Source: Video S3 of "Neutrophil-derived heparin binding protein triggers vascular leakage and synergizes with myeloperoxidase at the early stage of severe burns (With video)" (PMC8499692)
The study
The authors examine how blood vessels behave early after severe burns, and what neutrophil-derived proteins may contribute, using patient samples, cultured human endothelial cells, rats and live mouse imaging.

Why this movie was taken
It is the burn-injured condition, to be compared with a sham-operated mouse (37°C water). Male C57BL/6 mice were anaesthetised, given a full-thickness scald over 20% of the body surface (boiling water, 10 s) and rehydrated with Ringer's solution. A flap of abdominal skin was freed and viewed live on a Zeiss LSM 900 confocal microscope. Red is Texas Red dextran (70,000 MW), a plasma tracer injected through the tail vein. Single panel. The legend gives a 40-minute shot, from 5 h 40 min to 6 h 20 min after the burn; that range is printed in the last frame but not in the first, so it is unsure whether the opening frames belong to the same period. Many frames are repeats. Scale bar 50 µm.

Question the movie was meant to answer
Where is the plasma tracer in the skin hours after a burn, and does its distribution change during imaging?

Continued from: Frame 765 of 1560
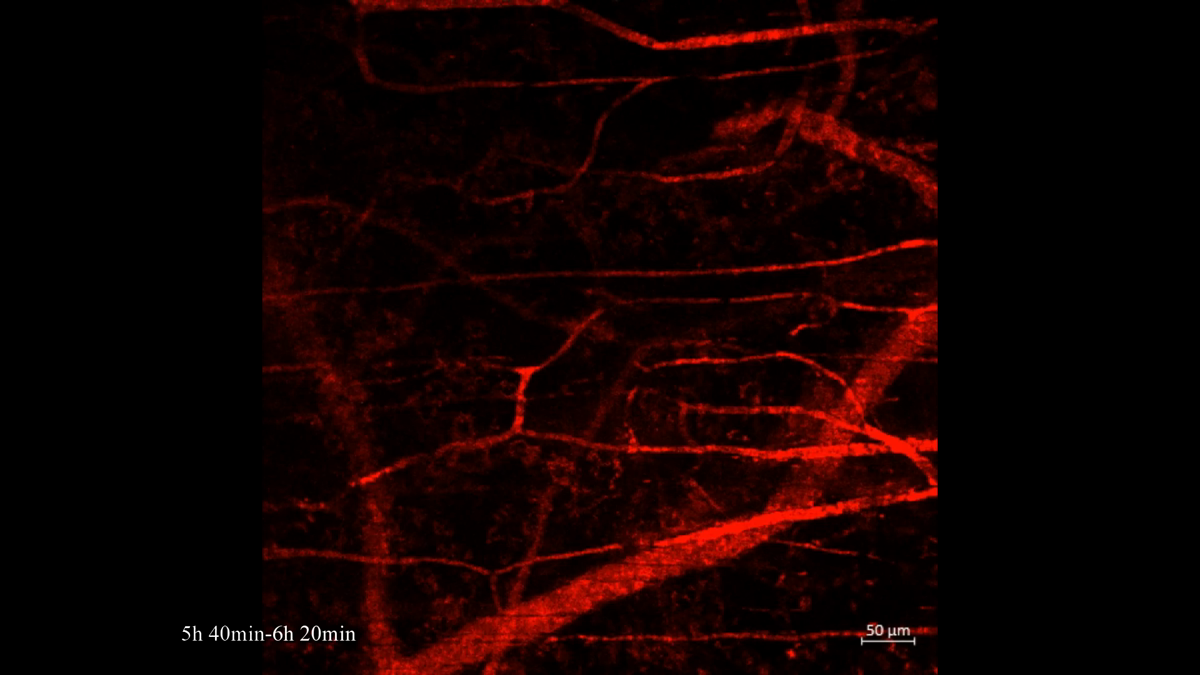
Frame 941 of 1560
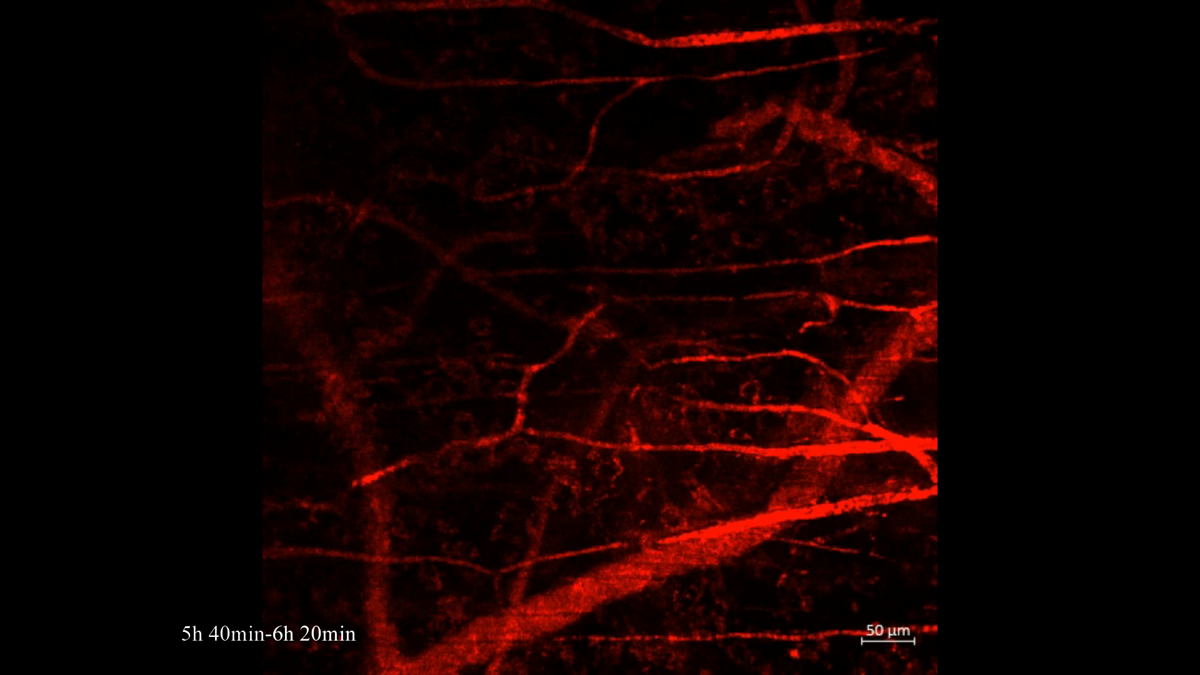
Leakage continues: the haze between the crossing capillaries brightens by about another half and now fills much of the space between them and the trunk, while the trunk's own signal stays level. Tissue far from the trunk hardly changes, so the gain is local, as expected if the barrier is weakest around these converging vessels. In inflamed cremaster muscle too, venular dextran leakage is patchy along the vessel (PMC5976979). Between the muscle capillaries, a ring roughly 15 µm across and a smaller spot below it become clearer and hold their places, perhaps perivascular cells such as macrophages holding tracer.

In the long capillary a tracer gap creeps along at only about 1–2 µm/s, if the scans are evenly spaced, and then drifts back; red cells in resting rat muscle average about 240 µm/s (PMC8087980). A dark gap in its neighbour stays nearly fixed. Both capillaries are therefore almost stagnant, although gaps in the main crossing and U-shaped capillaries still change at every scan. Packed red cells, lodged leukocytes or low pressure could cause this.

The long capillary also loses its far half while a crossing pair of vessels emerges beyond it, which suits slight tilt of the flap.

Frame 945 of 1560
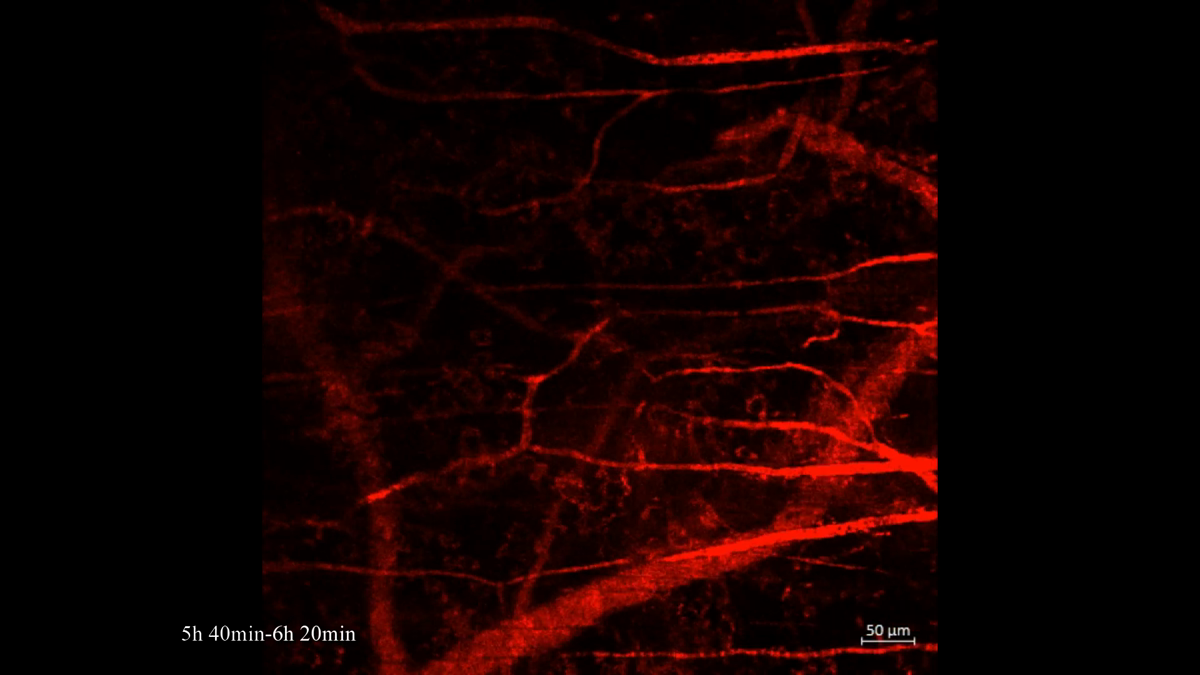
The flap jolts by roughly 10–17 µm over the field, in one early step, then barely moves. Vessels in the same rows shift by similar amounts on both sides of the field, so much of the unevenness probably comes from movement during the scan, perhaps with a breath or twitch, and no swelling is needed.

The capillaries change with that step. The hooked capillary's broad, bright junction thins to a fine curved loop, while the curved capillary next to it now continues through a thin segment to the junction over the trunk. Both fit a small change of depth through existing vessels.

Faint haze looks slightly fuller where capillaries cross the trunk and between the muscle capillaries nearby, including a patch bounded by a fine cross-link. It gained this with the movement and did not grow afterwards, so this small step reflects depth; only the slow build-up before it speaks for leakage. The ring-like profiles travel with the tissue.

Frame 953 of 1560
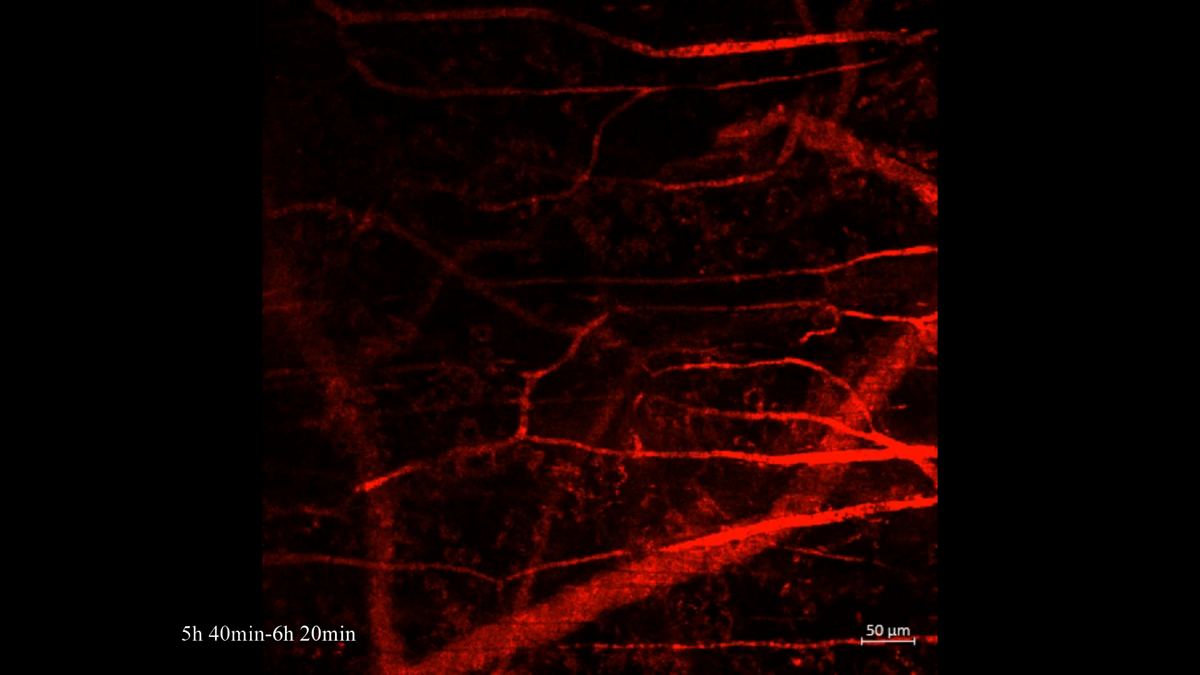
The flap recoils. The uppermost capillaries first travel a few micrometres further while the lower ones already start back; the next scan then brings most of the field back by about 7–13 µm, undoing roughly half of the jolt. Such uneven, reversing movement, seen again after a much larger jolt earlier, suits a breath, gasp or twitch caught during a line-by-line scan, and does not suggest oedema.

The haze between the capillaries crossing the trunk stays at about the level reached with the jolt. Two scans are too few to show a slow leak, so this neither supports nor weakens it. The ring-like profiles travel with the tissue.

A short twig at the inner end of the middle crossing capillary fills and then fades, perhaps as a red cell passes or the tissue tilts. Small dark notches along one edge of the trunk's bright companion persist. They may be blood cells excluding dextran near the wall, possibly leukocytes, but nothing here labels them.

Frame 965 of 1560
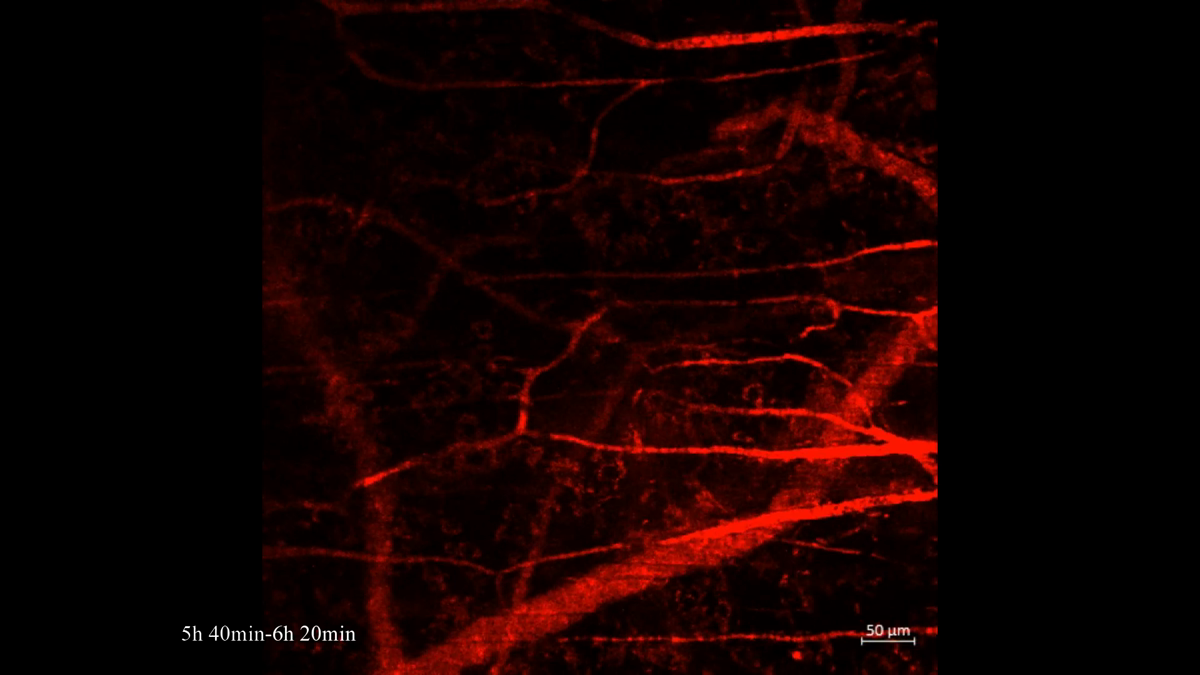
The flap completes its recoil. After almost no net movement at first, most of the network shifts about 4–7 µm in the same direction as in the last step, which brings it within a few micrometres of its place before the jolt. A jolt undone within several scans again suits breathing or another body movement better than swelling. The haze where capillaries cross the trunk, and the ring-like profiles, travel with the tissue and stay about as bright, but the interval is too short to show a slow leak.

Filling changes only locally. The curved capillary thins and dims where it passes over the trunk early on and stays that way, while the trunk behind it is at least as clear, so a slight change of depth is likely. A gap opens late in the tracer column just beyond the base of the fork, with dextran on both sides. A passing blood cell could displace plasma there, although brief plugging or tilt remains possible. The dark notches in the trunk's narrow companion look only a few micrometres wide, which suits red cells better than whole leukocytes, but their identity remains open.

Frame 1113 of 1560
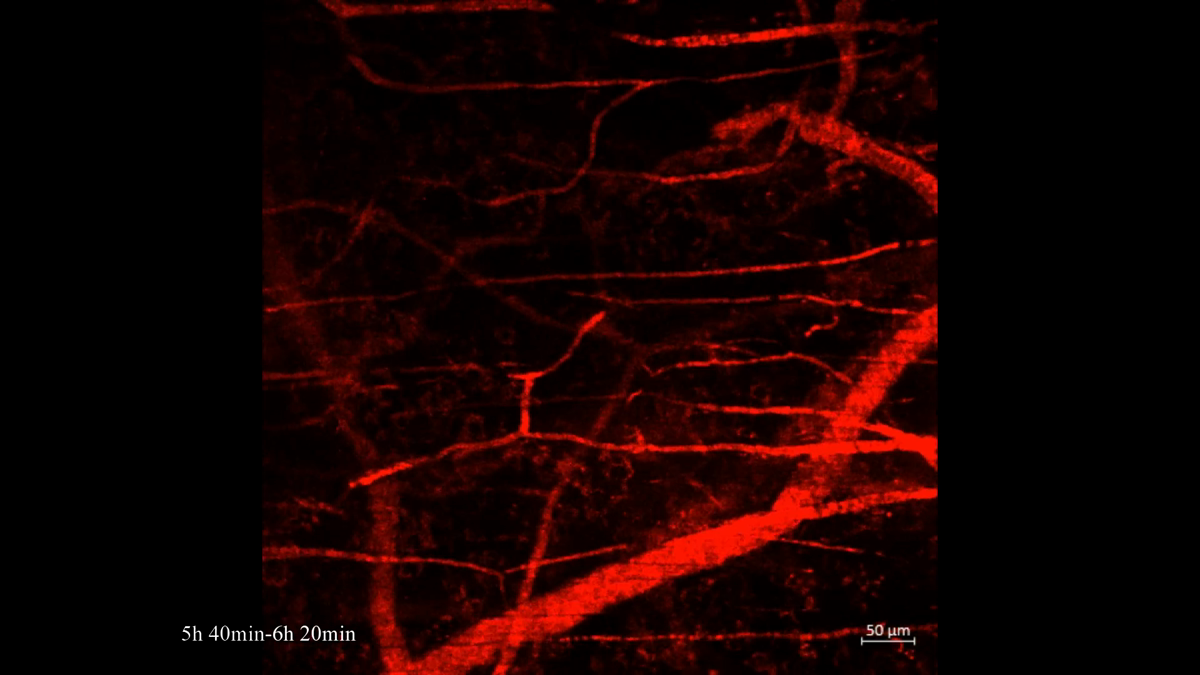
The tissue keeps filling for most of this interval: haze between the crossing capillaries rises by roughly a fifth to a quarter and the tissue beyond the trunk also brightens, while the trunk does not, so slow dextran leakage probably continues. The gap beyond the fork's base refills early, as a passing blood cell would allow.

Late on, the view moves through depth. Over a few scans the vessels dim while the haze looks fuller; then, over roughly the next 50 s, the trunk fills out brightly, the forked capillary and side venule strengthen, and the long capillary regains its far half. The trunk's narrow companion loses its distinct course and the haze thins markedly. A fresh dose of dextran or a detector change would not push vessels and haze in opposite directions, so the optical plane probably moved toward the trunk's layer, perhaps through refocusing. The haze is therefore densest at another depth, in the layer of the crossing capillaries, and its sudden drop is not clearance.

The oblique vessel now continues past the trunk, so it may cross it rather than branch from it, as I assumed earlier. A faint ring roughly 15 µm across remains between the crossing capillaries.

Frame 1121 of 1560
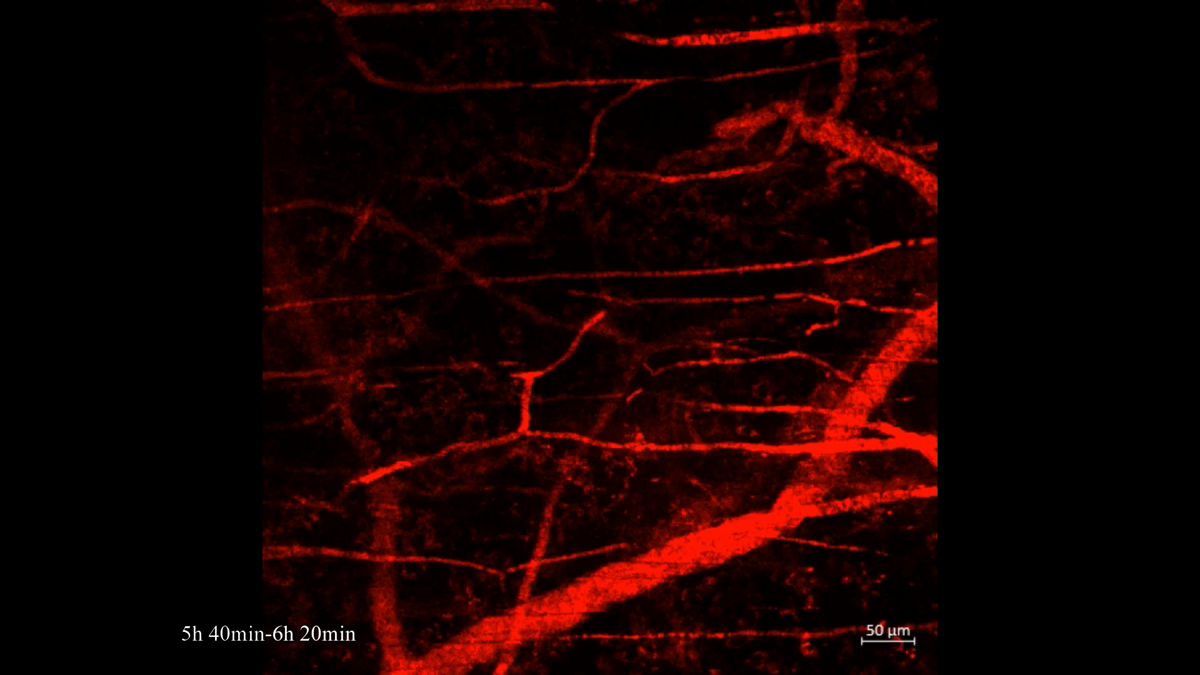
The system barely changes here. The vessels that brightened in the last step stay bright, and the haze along the trunk near its bend holds its brightness and extent, although the interval is too short to show a slow leak. The network also keeps its position, so the earlier step has settled and the flap is resting.

Small gaps in the long capillary's tracer column near the trunk keep their spacing and shift by only a few micrometres between scans. If blood were streaming, the pattern would be new each time, so this capillary is probably almost stagnant, its plasma trapped between slow red cells. The side venule's narrow upper segment becomes slightly clearer where it approaches the fork's outer end, while that end loses some brightness, so slight tilt is likelier than altered filling.

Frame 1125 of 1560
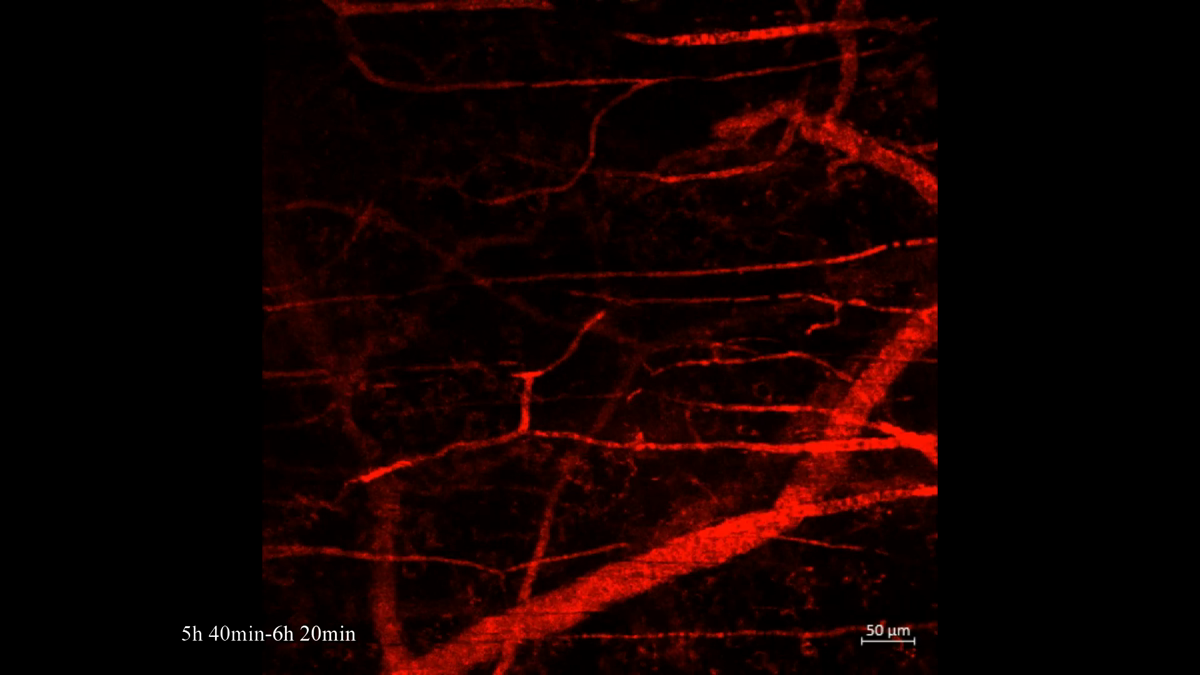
The whole field dims together in one step: lumens, capillaries and tissue haze all lose roughly 15–20%, and the network holds its place. Loss of plasma or clearance of dextran would not affect vessels and tissue alike within seconds, so the step probably comes from the imaging, or from a small change of depth. It does not show whether the haze is leaked tracer or blur from the trunk, and cannot show a slow leak.

The trunk's dark speckling suits red cells excluding dextran. Short gaps in the long capillary's tracer column keep their pattern and shift by only about 10 µm or less between scans, so blood there is still barely moving.

Between the crossing capillaries, the ring about 15 µm across is somewhat sharper, and a fine cross-link to the main crossing capillary is easier to follow. The ring's persistence supports a fixed structure, perhaps a perivascular cell outlined by or holding tracer, but slight refocusing could explain its clearer outline.

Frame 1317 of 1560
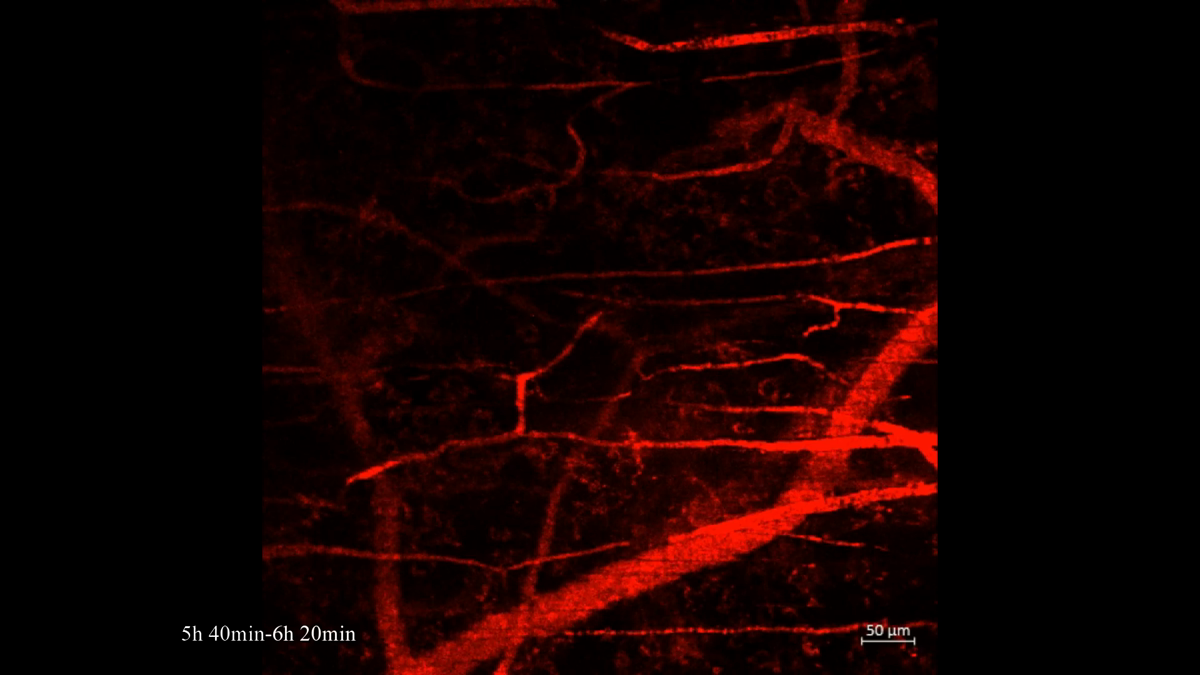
Dextran builds up in the tissue again. With the trunk's signal nearly level or slightly falling, the haze between the crossing capillaries and beside the bend brightens smoothly, by roughly 40% between the crossing capillaries once the preceding dip has recovered, and tissue beyond the trunk fills too. Tissue far away hardly changes, so the leak is regional, still without a sharp front. This is the same trend as before the change of depth, now seen in a different plane, which makes focal drift alone a poor explanation.

Slow drift continues as well: the trunk's narrow companion regains its smooth course, the hooked capillary becomes more continuous, and the looping upper capillary dims or breaks up. Ring-like profiles between the crossing capillaries sharpen and keep their places, probably perivascular cells outlined by or holding tracer, but that remains a guess.

Tracer gaps in the long capillary only creep, so its blood stays almost stagnant, while a gap in the main crossing capillary beyond the fork's base opens late and soon refills, as a passing blood cell would allow. The fine cross-link nearby fades early and stays lost, so it may have left focus.

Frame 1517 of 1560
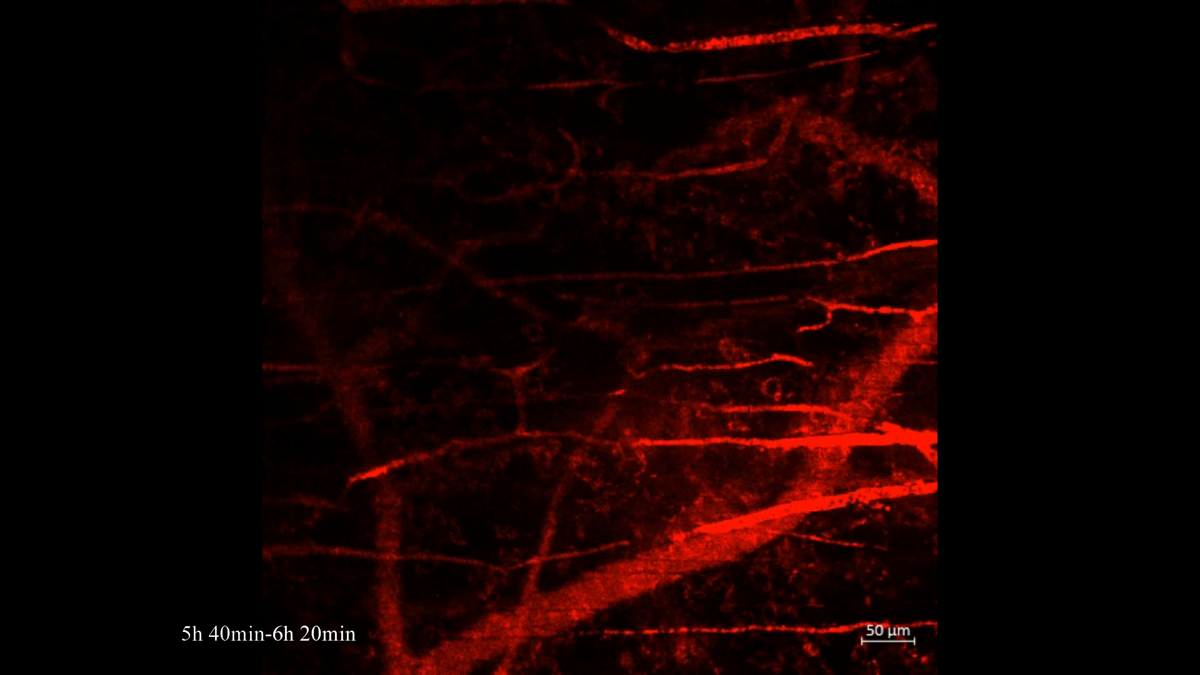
The haze near the trunk keeps growing while the vessels feeding it look dimmer. Tissue between the crossing capillaries and beside the bend gains roughly a third to nearly a half, yet the trunk loses about a sixth of its signal and tissue far from it dims. Blur from the trunk should fade with the trunk, and a general change of brightness should act everywhere, so extravasated dextran accumulating locally is the best explanation, although the saturated main crossing capillary could still add some glare. It spreads as a diffuse cloud rather than a front. A ring between the capillaries sharpens and keeps its place, again suiting a fixed structure, perhaps a perivascular cell.

Plasma signal becomes more uneven among the capillaries. The fork fades gradually, then loses most of its oblique arm late, as the adjoining middle of the main crossing capillary dims too, while its outer part stays bright. Slower flow or packed blood cells could reduce filling, but the upper venule and side venule weaken as the trunk's companion stands out more, so tilt or focal drift also contributes. Gaps in the U-shaped capillary, still at first, begin to change again, so its blood is probably moving once more.

